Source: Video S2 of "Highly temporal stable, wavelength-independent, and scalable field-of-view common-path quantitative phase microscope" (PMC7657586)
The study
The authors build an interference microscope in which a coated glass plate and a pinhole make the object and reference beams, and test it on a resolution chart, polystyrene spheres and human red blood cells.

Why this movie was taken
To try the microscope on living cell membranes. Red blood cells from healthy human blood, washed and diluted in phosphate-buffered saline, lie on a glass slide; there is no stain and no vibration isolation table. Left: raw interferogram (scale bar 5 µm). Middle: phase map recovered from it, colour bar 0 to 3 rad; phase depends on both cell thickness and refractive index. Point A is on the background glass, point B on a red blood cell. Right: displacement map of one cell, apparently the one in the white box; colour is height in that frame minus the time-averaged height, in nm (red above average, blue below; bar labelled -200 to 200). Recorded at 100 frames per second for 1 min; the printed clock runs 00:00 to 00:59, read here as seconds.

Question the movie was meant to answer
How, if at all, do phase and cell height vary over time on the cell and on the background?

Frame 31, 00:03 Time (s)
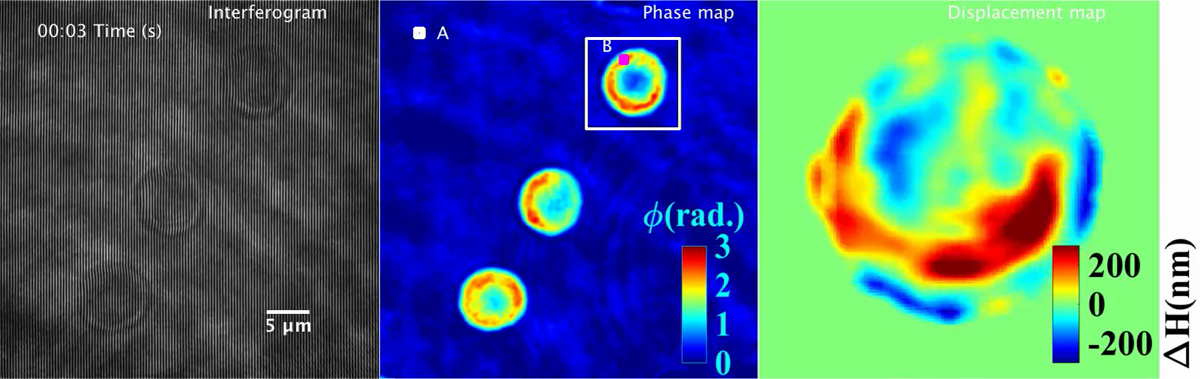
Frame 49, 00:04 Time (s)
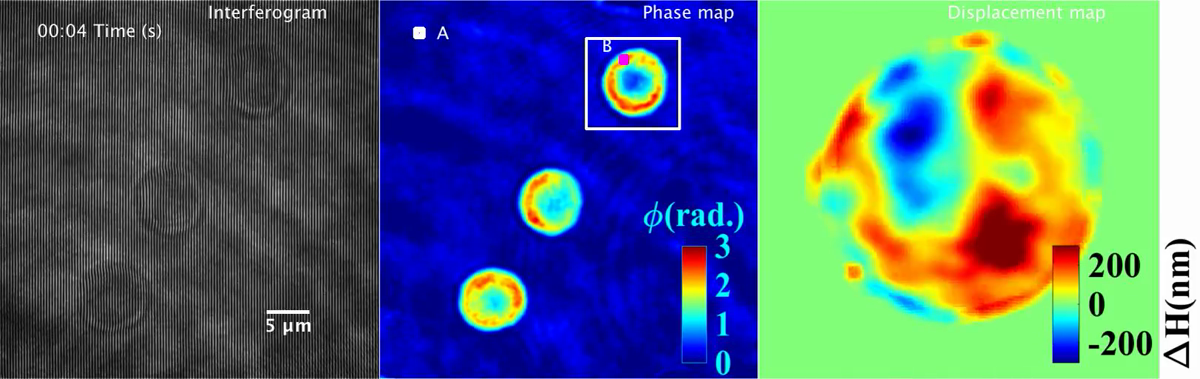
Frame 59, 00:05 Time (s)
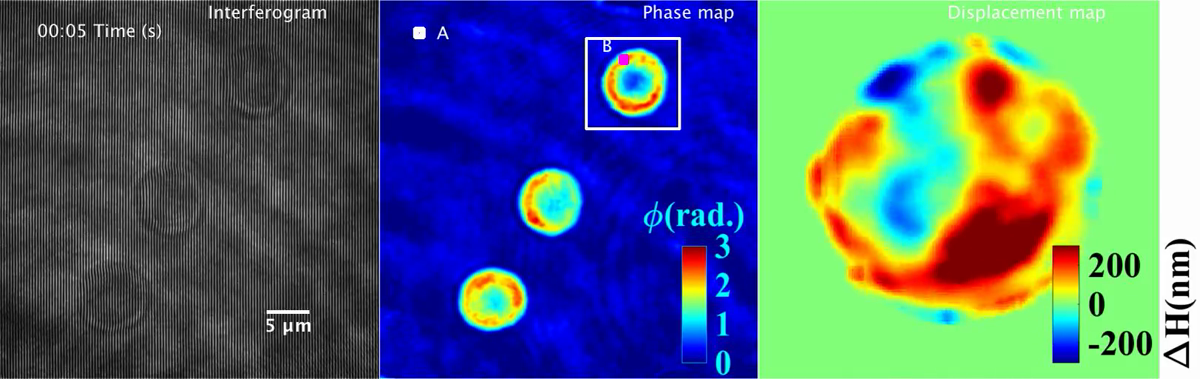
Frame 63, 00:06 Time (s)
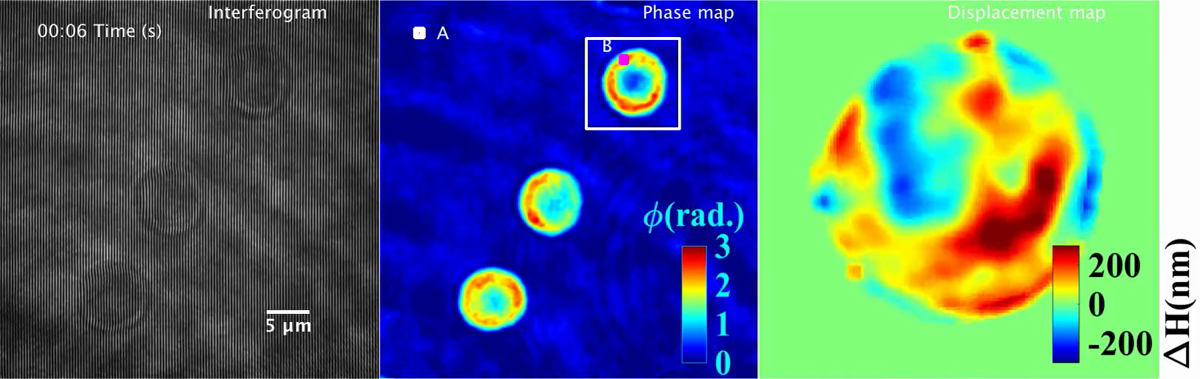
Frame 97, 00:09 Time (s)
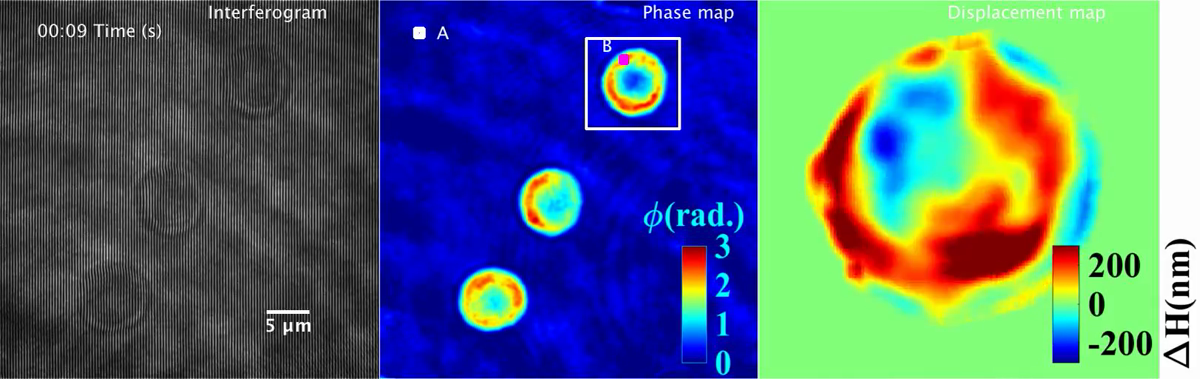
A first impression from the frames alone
Inner slope and opposite rim trade height, as if the dimple shifts inside a nearly fixed outline. Seen in frames: from about 3 to 13 s the trough-flank inner slope is low while the rim opposite B is high (frames 35, 69, 97, 103, 120). Later the same slope is high while that rim, or the rim just beside it, is low (frames 291, 376, 393, 409, 411, 428, 496). The notes treat these regions separately. Inference: a dimple displaced first toward the trough flank and later toward the rim opposite B would produce both signs at once, with haemoglobin solution exchanged across the cell and volume conserved. The outline shift of no more than about 70 nm is too small on the gentle inner slope. A mobile dimple would be a soft internal mode, interesting because red cells are reported to remember where their rim and dimple belong. Tilt or a slow rocking motion could look similar.

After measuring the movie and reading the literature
Red-cell interior shifts inside a steadier outline
In 3 of 3 red blood cells in one movie the inner height pattern shifted relative to the cell outline by more than background noise would give, but the reported height trade between two places was tested on one cell, is mostly a single slow change, and is fitted better by a lopsided thickness change than by a sliding dimple.

A resting red cell is a flexible disc with a hollow. The first reader saw one inner slope and the opposite rim exchange height, and proposed that the hollow moves inside a fixed outline.

The tests against come first. In the one cell where the trade was reported, it is essentially one slow switch near 15-25 s. Removing a straight line leaves r = -0.17, and before and after 20 s the correlation is slightly positive. With rigid slide and tilt removed it is -0.12, which meets half of the reader's own refutation test. Translation of the dimple fits worse than a tilt or edge-vanishing dipole in 3 of 3 cells, and no better than the top of random smooth shapes. A fixed-cell control does not exist in this paper.

What is seen: the signs are real. The slope goes from -128 nm (3-13 s) to +59 nm (37-56 s), and the rim opposite B from +220 to -140 nm. Phase I recovered from the raw fringes gives the same map (r = 0.95 boxed).

The inside also moves relative to the edge. In the boxed cell the interior moved 136 nm in x while the edge moved 27 nm. I then put real background fluctuations onto each static cell and ran the same fits. The range and spread of relative motion exceed every background patch in 3 of 3 cells; the slow early-to-late change does so in only 2 of 3.

The shift number summarises a lopsided change and does not prove that a hollow slides. Rigid rocking of a flat-bottomed cell and focus change add almost nothing. Volume exchange is not established: net mean phase of the boxed cell fell 5.5% beside a drifting background.

The instrument is not fully cleared. Boxed and middle cells share their slow course (r = 0.90, falling to 0.39 after a line is removed), and boxed and bottom share 0.72 after a line is removed. Illumination drifts over the same minute and follows the boxed and middle shifts (|r| about 0.9). The background control does not cover a drift that acts on the cell image itself. With memory up to 12 s in a 60 s film, one switch is also what slow flicker can give.

The paper shows one displacement map and two point traces and does not analyse the pattern. Low-order flicker modes are known from holographic PCA (PMC3416845), and slow anticorrelation of distant points from optical tweezers (PMC7844050). I judge this a new instance of known low-order flicker, in three cells of one movie, cause untested.

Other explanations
1. True translation of the dimple, about 12%. For: interior moves relative to outline, 3 of 3 cells. Against: fits worse than plane tilt plus slide with equal parameters in 3 of 3 (0.459 v 0.512, 0.463 v 0.582, 0.385 v 0.585), and falls below the 95th percentile of random smooth templates in all 3 (0.483, 0.541, 0.450).
2. Instrument drift as the main cause, about 12%. For: the slow intensity component (82% of low-pass intensity variance) correlates -0.89 with boxed x and +0.91 with middle y shift; detrended -0.67 and +0.12, and -0.66 with bottom x. Background right of the boxed cell drifts about 100 mrad. Shared PC1 courses. Against: adding real background to static cells does not reach the motion in 3 of 3. That control covers additive background only, not a drift that acts on the cell image itself.
3. Rigid rocking of the whole cell, about 5%. Against: a flat-bottomed rocking template adds under 0.01 to R2 in 3 of 3. A plane tilt fits nearly as well as the dipole, so tilt is not separated as a shape; a symmetric cell tilting would only slide sideways to first order (inference).
4. Rigid slide alone, about 3%. R2 0.27, 0.13, 0.23.
Focus drift: Laplacian template R2 0.03, 0.01, 0.00, rejected.

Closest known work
Nearest: PMC3416845 (Boss 2012, opened in parts): holographic maps of red-cell flicker split by PCA into low-order modes, largest at long wavelength, most in orientation pairs, single cells sometimes favouring one orientation. Same: spatial flicker modes in phase maps. Differs: adhered, registered cells, edges excluded, 198 cells, fixed-cell control. Left as new: only the measured interior-to-outline wander over seconds to tens of seconds, in 3 cells of one movie; not seen in the passages read.
PMC7844050 (opened in parts): distant points on a red cell are anticorrelated, more at low frequency (r -0.35 to -0.41 in 10 s windows). Differs: edge signals, read as expansion or an orthogonal mode.
PMC9222013 (opened in part): static uneven rim thickness, not dynamics. A paper on red-cell shape memory itself was not found in the searches.

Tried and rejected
Whole-cell slide alone, rim rotation, m=2, focus and flat-bottom rocking templates fitted poorly or added little. Background stripes above and below the trough flank do not follow it (r 0.05, -0.05), but a strip to the left does (r 0.80, p 0.037, 29 nm SD). First panel-to-panel registration was imperfect (r 0.69-0.76), so model fits used the phase panel alone. Volume conservation not shown: net mean phase fell 5.5% in the boxed cell, 0.6% and 0.4% in the others; the boxed value is affected by drifting background beside it.

